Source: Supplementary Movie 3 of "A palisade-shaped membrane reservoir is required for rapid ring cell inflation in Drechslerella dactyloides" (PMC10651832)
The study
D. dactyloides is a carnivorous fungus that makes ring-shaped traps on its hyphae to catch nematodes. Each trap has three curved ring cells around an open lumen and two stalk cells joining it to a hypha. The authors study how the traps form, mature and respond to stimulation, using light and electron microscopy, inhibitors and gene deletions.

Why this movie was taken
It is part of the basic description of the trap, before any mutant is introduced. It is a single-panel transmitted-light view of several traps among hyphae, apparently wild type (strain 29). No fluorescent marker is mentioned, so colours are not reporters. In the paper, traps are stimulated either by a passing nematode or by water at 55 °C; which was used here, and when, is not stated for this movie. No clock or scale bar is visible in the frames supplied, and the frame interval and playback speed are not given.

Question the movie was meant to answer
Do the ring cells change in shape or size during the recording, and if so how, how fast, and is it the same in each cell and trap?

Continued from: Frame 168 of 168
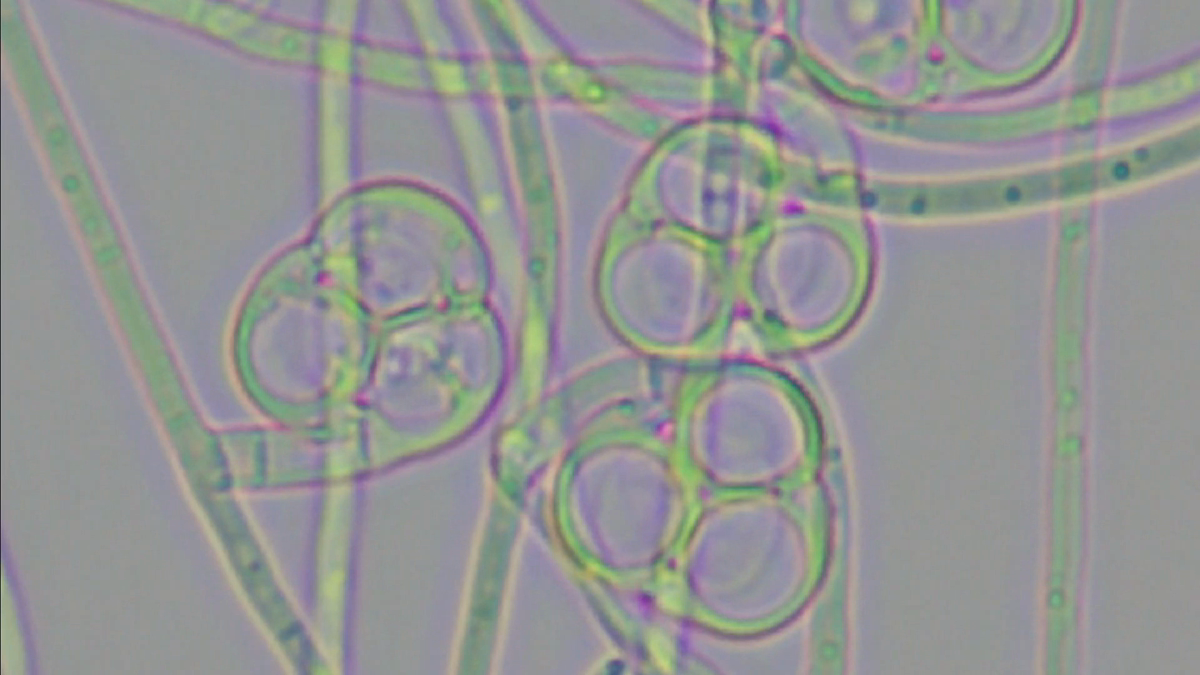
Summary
*D. dactyloides* closes its traps by inflating ring cells. From other work, water entry probably drives this, with the lumen-facing wall yielding and stored membrane supplying surface. No clock is shown, so times are frame numbers.

At frames 1 and 8, slender ring cells surround open lumens. Between frames 8 and 14 they balloon inward until three lobes nearly fill each lumen, while the rings become more compact; the middle trap's outline loses about a fifth of its area. Frame 9 carries open and closed outlines together. At frame 25 the lobes settle together without measurable growth. From frames 33 to 54 outlines enlarge by a few per cent. By frame 41 large clear compartments, probably vacuoles, stand out; most have rounder edges by frame 77. Outlines then nearly hold to frame 168, while a few interiors keep remodelling.

Stalks and hyphae do not visibly swell, so the response belongs to the ring cells. A shared stimulus, probably hot water, best explains the near-synchrony: the field also brightens at the closing step. No worm is visible, so closure persists without prey; the movie cannot show whether the cells survive.

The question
Partly answered. Ring cells clearly change shape and size: compare frames 1 and 8 with frames 14 and 25. Every cell that can be followed becomes a broad lobe, mainly by bulging into the lumen; volume cannot be measured from this view. From frame 14 to 54 the leftmost trap's outline grows about 6% and the middle trap's about 3%; from 77 to 168 growth is about 1% or less. The lower trap's outline is partly hidden and less certain. All three nearly complete traps, and the visible part of the fourth, respond alike, within at most six frames. Cells differ more in their interiors than in final shape. Speed in seconds and firing order within a ring are unresolved, because the frame interval is unknown and images are held or doubled.

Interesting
1. Large clear compartments become distinct after closure (frames 33, 41, 49). In other work, uninflated ring cells hold small vacuoles and a large one develops within about 2.5 s of inflation (PMC9769606), which fits this order. Fusion may stabilise the swollen cell rather than start its swelling, but loss of the fusion protein DdVam7 also impairs inflation there, so vacuoles may matter earlier. Test: high-speed imaging with vacuole-membrane and plasma-membrane markers.

2. Closure pulls on its support, and the pull is transient. By frame 9 the leftmost parent hypha bends toward the ring at the stalk by about a third of its width; by frames 77 to 98 it is back in place. Cells may shorten along the ring as they widen, then let the stalk recoil. The movement is clear; medium flow could contribute, since an unattached hypha also shifts at frame 9 but does not return. Test: track septa and wall-bound beads in three dimensions.

3. Interiors diverge late. The leftmost trap's stalk-side cell keeps strands and granules to frame 168, while a fourth-trap cell is still breaking up a partition between frames 98 and 168. Fusion may be incomplete or delayed, or cells damaged. The difference is clear, its cause uncertain. Test: vacuole and viability dyes across many traps, comparing stalk-side with other cells and heat with nematode touch.

